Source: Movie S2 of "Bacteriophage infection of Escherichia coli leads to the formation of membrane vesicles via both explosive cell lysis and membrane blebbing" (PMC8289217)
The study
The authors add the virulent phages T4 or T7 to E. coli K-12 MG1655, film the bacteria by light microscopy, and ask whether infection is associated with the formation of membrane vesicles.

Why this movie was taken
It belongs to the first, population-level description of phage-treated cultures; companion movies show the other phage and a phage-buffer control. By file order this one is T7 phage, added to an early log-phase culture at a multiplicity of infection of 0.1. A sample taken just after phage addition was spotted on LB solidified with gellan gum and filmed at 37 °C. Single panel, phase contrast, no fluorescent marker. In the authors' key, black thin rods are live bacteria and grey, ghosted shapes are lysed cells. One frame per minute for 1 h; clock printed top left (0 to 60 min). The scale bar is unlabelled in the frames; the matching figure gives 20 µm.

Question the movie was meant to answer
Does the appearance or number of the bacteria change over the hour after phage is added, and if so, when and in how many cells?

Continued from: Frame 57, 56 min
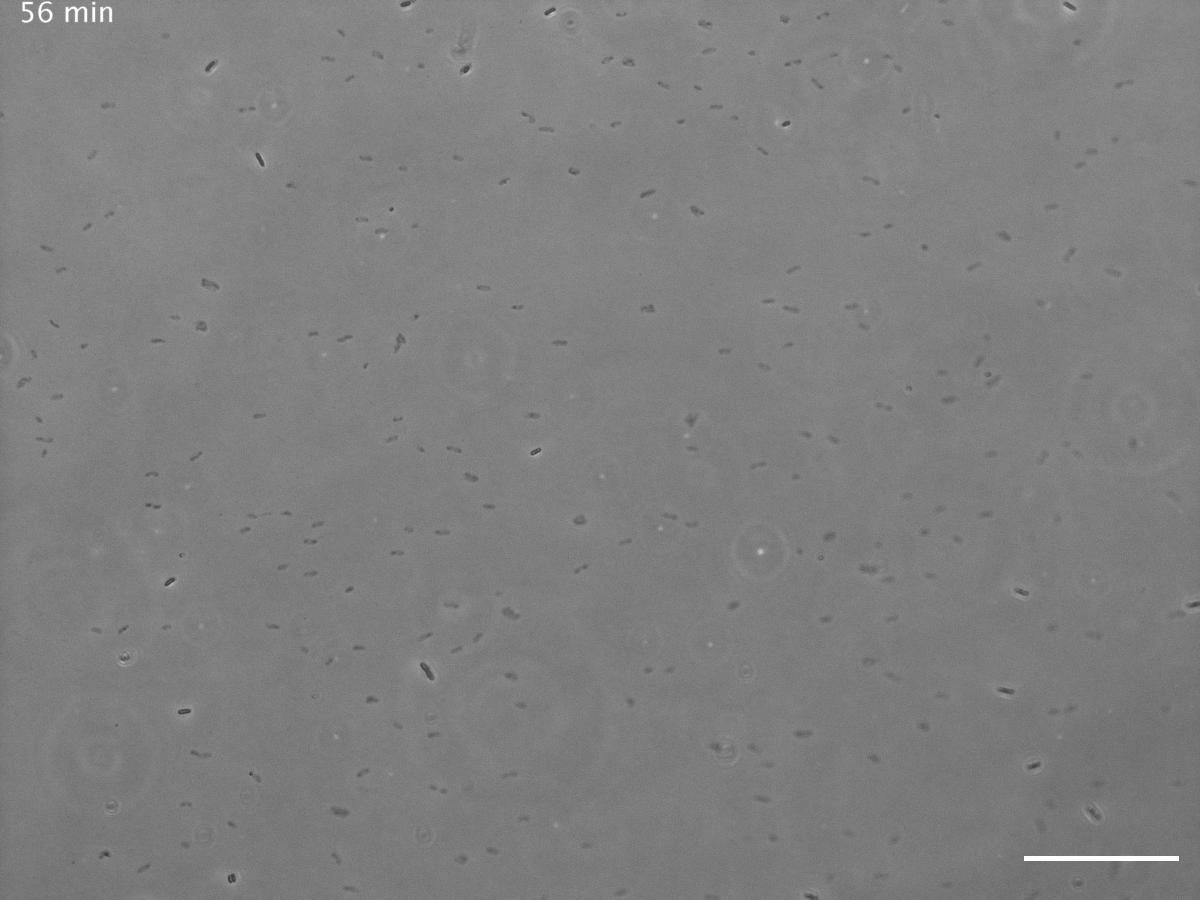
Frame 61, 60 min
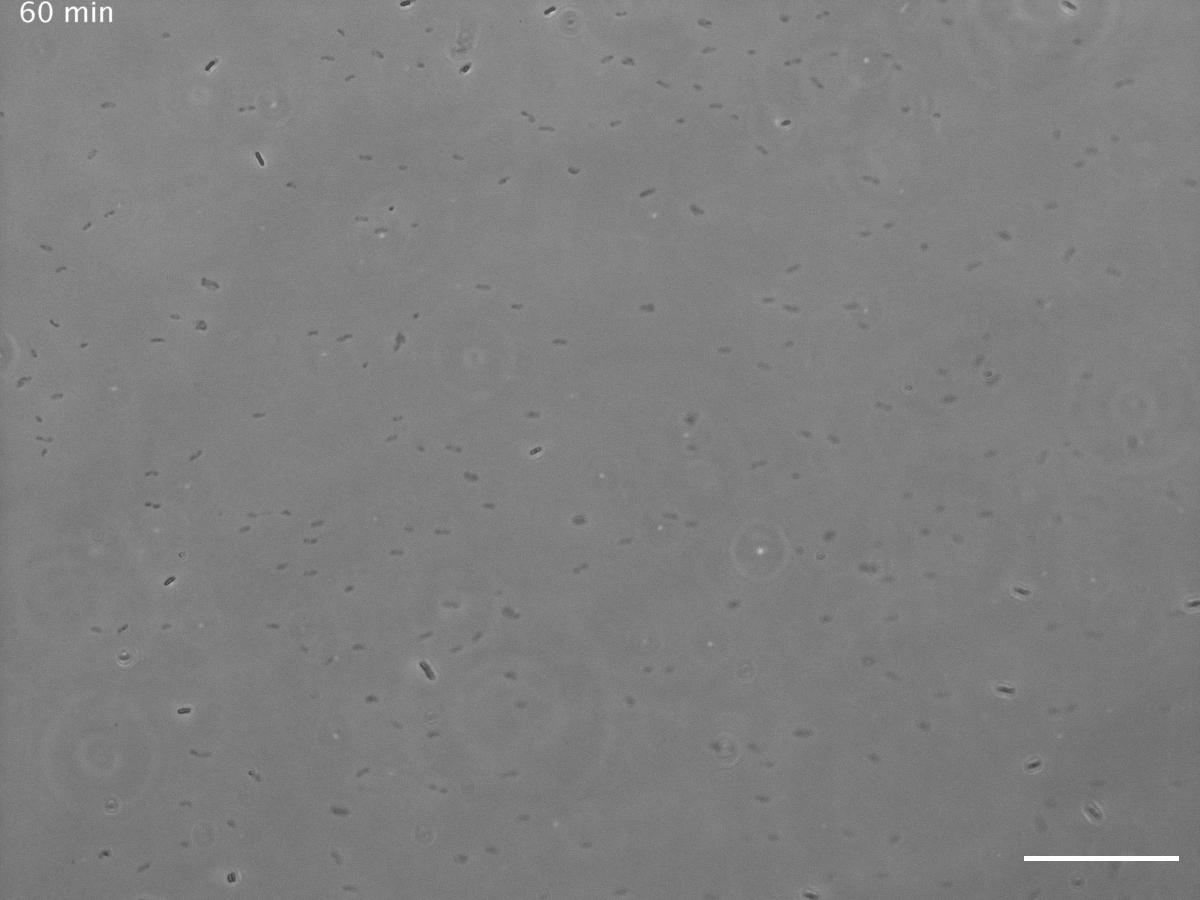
The population has reached a near standstill: none of the roughly 15 remaining dark cells clearly loses its cytoplasm between 56 and 60 min. Slight fading of some ghosts matches a small focus shift, so it is not further lysis. The survivors also show no clear elongation or division. Since about 40 min the single survivors have not enlarged, while cells in the companion culture without lysis gained about a third in area over a similar time, so these cells are probably non-growing, damaged, or held in a stalled or late infection. Some never enlarged measurably during the hour; others grew slowly until about 28–34 min and then stopped, as if infected then without yet lysing. Four quiet minutes cannot exclude another late burst, and regrowth of rare resistant mutants would need longer filming.

Over the hour, more than nine-tenths of the bacteria went from dark to ghosted, mostly by about 32 min. The accelerations near 12 and 26 min are consistent with phage released by early victims infecting the rest, although neither phage nor adsorption is visible and the first could also come from cells already infected at the start. Ghosts still keep their outlines, so much envelope material remains in place; this view cannot show whether some became vesicles.

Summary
In phase contrast, an *E. coli* cell stays dark while its envelope holds a dense cytoplasm and turns into a pale ghost once that cytoplasm escapes. In other work, T7 replicates and ruptures its host in about 15 min (PMC8365609) with holin, endolysin and spanins, and the progeny infect neighbours.

At 0 min nearly all cells were dark rods. Scattered cells lysed from about 3 min, and roughly 15% were gone by 8 min. Losses more than doubled in pace from 12 min and peaked near 15 min, leaving about half intact at 16 min and just under a third at 24 min, while some survivors still constricted or separated. A modest upturn from about 26 min left about a sixth at 32 min and a tenth at 40 min. Late single losses continued to 54 min, then none was clear to 60 min, with roughly 15 dark cells, about 5–7%, remaining.

The accelerations near 12 and 26 min fit successive phage generations of roughly 10–15 min, although phage and adsorption were never visible. Earliest infections probably began before filming, and the large wave may include cells already infected at 0 min, since treated cells barely grew from the start.

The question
Yes: the bacteria change in appearance, and the number of intact cells falls by more than nine-tenths. The 0 min frame shows dark rods; 16 min shows a mixture, about half ghosts; 32 min shows mostly ghosts; 48 and 60 min show a few dark survivors. Because ghosts stay in place, total bodies fall little while intact cells disappear. Percentages count bodies, so a side-by-side group counts once.

The movie answers when and how many clearly, but cause only partly. The companion movie that is presumably the buffer control shows no lysis, and its cells' total area grows about 2.7-fold in the hour, so filming conditions alone do not explain the loss. The identity of both movies rests on their content and file order. Whether vesicles form cannot be judged at this resolution.

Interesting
1. A few cells stay dark for the hour. Some never grow measurably; others grow slowly until about 28–34 min, then stop. They may be dormant, damaged or in stalled infections; resistant mutants should probably have grown. On confined surfaces, capsule that slows T7 adsorption also lets *E. coli* persist, but those cells keep growing (PMC10746221). Persistence is clear, its cause uncertain. Test with longer filming, a fluorescent T7 reporter and regrowth after phage removal.

2. One side-by-side group became a round dark body between 13 and 14 min, swelled by about 20% in area near 23 min and paled between 25 and 26 min. It may be a wall-weakened cell whose membrane briefly resisted bursting, or a group that tipped up and gave way together. The event is clear, the mechanism a guess from one case. Test with membrane and cell-wall dyes at higher magnification, and with endolysin or spanin mutants.

3. Touching cells, including recently divided pairs, often lysed minutes apart, in one case 13 min, and ghosts were scattered rather than spreading from foci. Separate adsorption times or variable lysis timing could explain this, with phage mobile in the liquid film. The asynchrony is clear, the cause unknown. Test by tracking labelled phage and pair lineages, and by mapping lysis times.

